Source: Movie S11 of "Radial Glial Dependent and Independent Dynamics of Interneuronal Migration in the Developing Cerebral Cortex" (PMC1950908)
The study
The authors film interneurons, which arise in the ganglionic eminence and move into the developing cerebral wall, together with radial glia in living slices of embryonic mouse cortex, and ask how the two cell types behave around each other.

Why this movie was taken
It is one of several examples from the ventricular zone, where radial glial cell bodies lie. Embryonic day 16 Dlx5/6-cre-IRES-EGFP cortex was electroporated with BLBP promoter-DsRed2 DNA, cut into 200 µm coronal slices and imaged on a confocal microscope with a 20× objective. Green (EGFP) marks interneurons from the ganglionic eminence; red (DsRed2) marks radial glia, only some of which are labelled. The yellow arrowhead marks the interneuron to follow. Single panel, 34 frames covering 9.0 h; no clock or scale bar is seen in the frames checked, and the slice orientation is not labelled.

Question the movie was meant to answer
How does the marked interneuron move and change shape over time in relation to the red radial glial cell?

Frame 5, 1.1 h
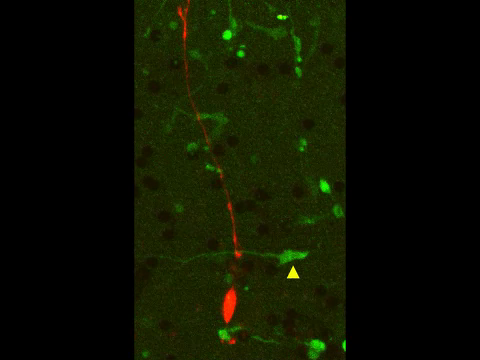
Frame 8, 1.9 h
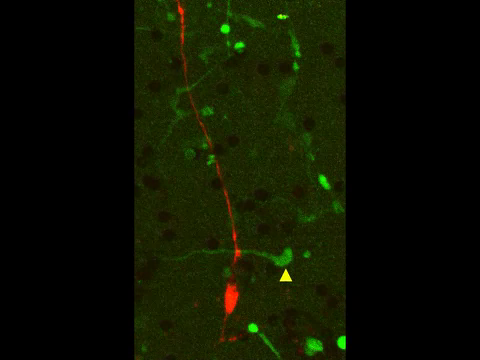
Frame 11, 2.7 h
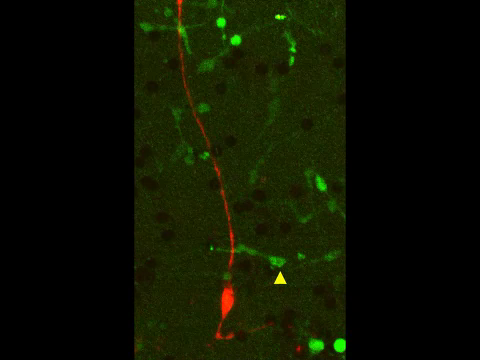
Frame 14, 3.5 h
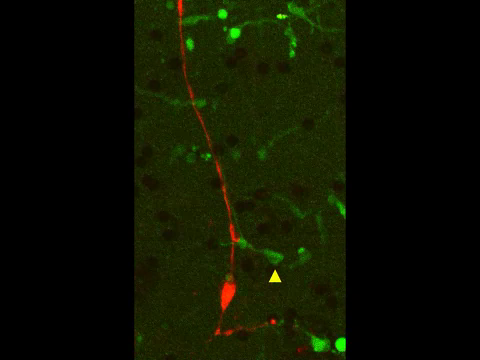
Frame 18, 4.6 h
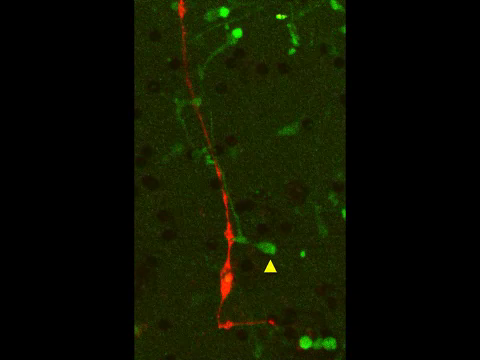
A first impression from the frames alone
A small round EGFP-positive body is surrounded by the rising glial soma and later loses its signal there. Seen in frames: a weak round EGFP body sits just pialward of the glial soma from about 1.1 h and holds its place. The soma slides up, and by 4.4 to 4.6 h DsRed2 cytoplasm rims the body, which then looks doubly positive. It remains within the soma outline until about 7.9 h, then its EGFP is hard to see, and a DsRed2-poor band lies near that level at 8.2 to 8.5 h. Inference: the radial glial cell may have engulfed and degraded a fragment of an interneuron, or is deforming around a neighbouring cell that it passes during nuclear migration. Simple overlap in depth is the main alternative. Neural progenitors can take up apoptotic debris in other work, but that is not shown here.

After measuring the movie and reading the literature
Glial cell slides past a green speck
In one brain-slice movie, a radial glial cell moving upward comes to overlap one small, stationary green speck that later vanishes abruptly, but nothing in the pictures shows that the cell swallowed or digested it, and why it vanished cannot be settled.

The question is whether a radial glial cell in an embryonic mouse cortical slice swallowed a fragment of a green interneuron. The deciding test, a z-stack through this cell, does not exist, so enclosure is untested. The claim kept is narrow: in 1 of 1 body, overlap is seen and engulfment is not shown.

The body is real. A small round EGFP-positive spot lies on the path of the glial soma from the first frame and keeps its place for 30 frames. It is green before red reaches it. The soma rises, and from about 4.4 h its DsRed2 covers the spot. Red in the body is then as bright as the soma, with no red-free hole; the pale feature is an arched cleft on one side. Because red is saturated, a small hole could be missed. Overlap in depth, apposition and enclosure all remain possible.

Green holds through frames 26-29, dims at 30 and is gone at 31. The spot ends darker than surrounding tissue, and a dark disc like others in the field is clear there from frame 32. Loss of EGFP alone would not give this. But the disc is not a full explanation either: green went while red was still 238, and red later recovered to 203 while green did not. What the discs are is unknown.

A change of imaged plane is only weakly supported. Background correlation is lowest at 30|31, but nearly as low at 15|16, when the body dimmed and recovered. Another green spot ends at frame 30, yet it had been fading; endings at frame 30 are no more frequent than at several other frames. The marked interneuron and most discs remain. The cause of the loss is undetermined.

A sister movie gives a contrast. In S10, 1 of 1 tracked body that looked yellow on a glial soma kept its EGFP through division and ended outside the red soma. Apparent double labelling can thus be apposition in that case. Three other movies show no clear case.

The source paper does not mention the body in the text searched, and Figs 1-3 and S1 do not show it. The nearest opened paper shows true phagocytic cups of Müller glia in zebrafish retina; soma movement through a crowded ventricular zone is known. I hold overlap or apposition with an unexplained loss at about 65%, and engulfment at 7-8%.

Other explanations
1) Engulfment with quenching or digestion, about 8%. For: long overlap; abrupt loss of green with red still high at frame 31; red recovers later and green does not. Against: no cup or rim resolved; the body is not carried by the soma; quenching alone would not take the spot below background, so it would need a dark disc to arrive as well. 2) Soma deforming around a small neighbour in the same plane, about 15%. For: arched red-poor cleft, frames 17-24. Against: it lies to one side; red is saturated at the body. 3) Green body as core of a dying cell that became the dark disc, about 5%. For: green spots do sit on or beside dark discs elsewhere, and green is lost before the disc is clear. Against: the one followed drifted off its disc by frame 9. 4) Bleed-through or codec artefact as the body itself, about 1%: it is green before red arrives (R 26-28). Striped green edges beside the strand are codec artefact, and chroma smear may lower green in part of the disc; but saturated soma reads G about 40-50, not 21-27. The remaining few percent is unassigned.

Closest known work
PMC10820749 (opened, passages by search words): nearest known. Live imaging of zebrafish retina shows radial Müller glia forming phagocytic cups around dying cells marked by SecA5-YFP, often handed to microglia. Same: radial glia next to a fluorescent body. Differs: death reporter, membrane-labelled cups and transfer of cargo, none available here. PMC4309187 (opened, passages by search words): review of interkinetic nuclear migration and crowding in the ventricular zone; accounts for basalward soma movement among packed neighbours. PMC10006210 (abstract only): Drosophila embryonic glia phagocytose apoptotic neurons. Searches 24-26, 29-32, 35, 36 gave no paper on radial glia of mouse cortex taking up interneuron fragments; this was an open-access word search and cannot show absence. Nothing is left here that can be claimed as new: uptake is not shown.

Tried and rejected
Bleed-through as origin of the body: rejected. Gradual degradation: not seen; green holds then steps down. DsRed2-free vacuole: not seen, but saturation limits the test. Whole-field refocus at frame 31: at best partial; correlation dip small and not unique, most discs persist. Clustered endings of green spots at frame 30: not exceptional. A third long track ending at 30, (227,301), is green still visible later, so a tracking break rather than a loss. Simple covering by the disc: does not fit the order of green and red changes. Body leaving as an intact cell: not seen in frames 31-34. Repeat in S8, S9, S10, S12: only S10 has clear overlap, without loss. The spot search found the target among 31 tracks of at least 8 frames.

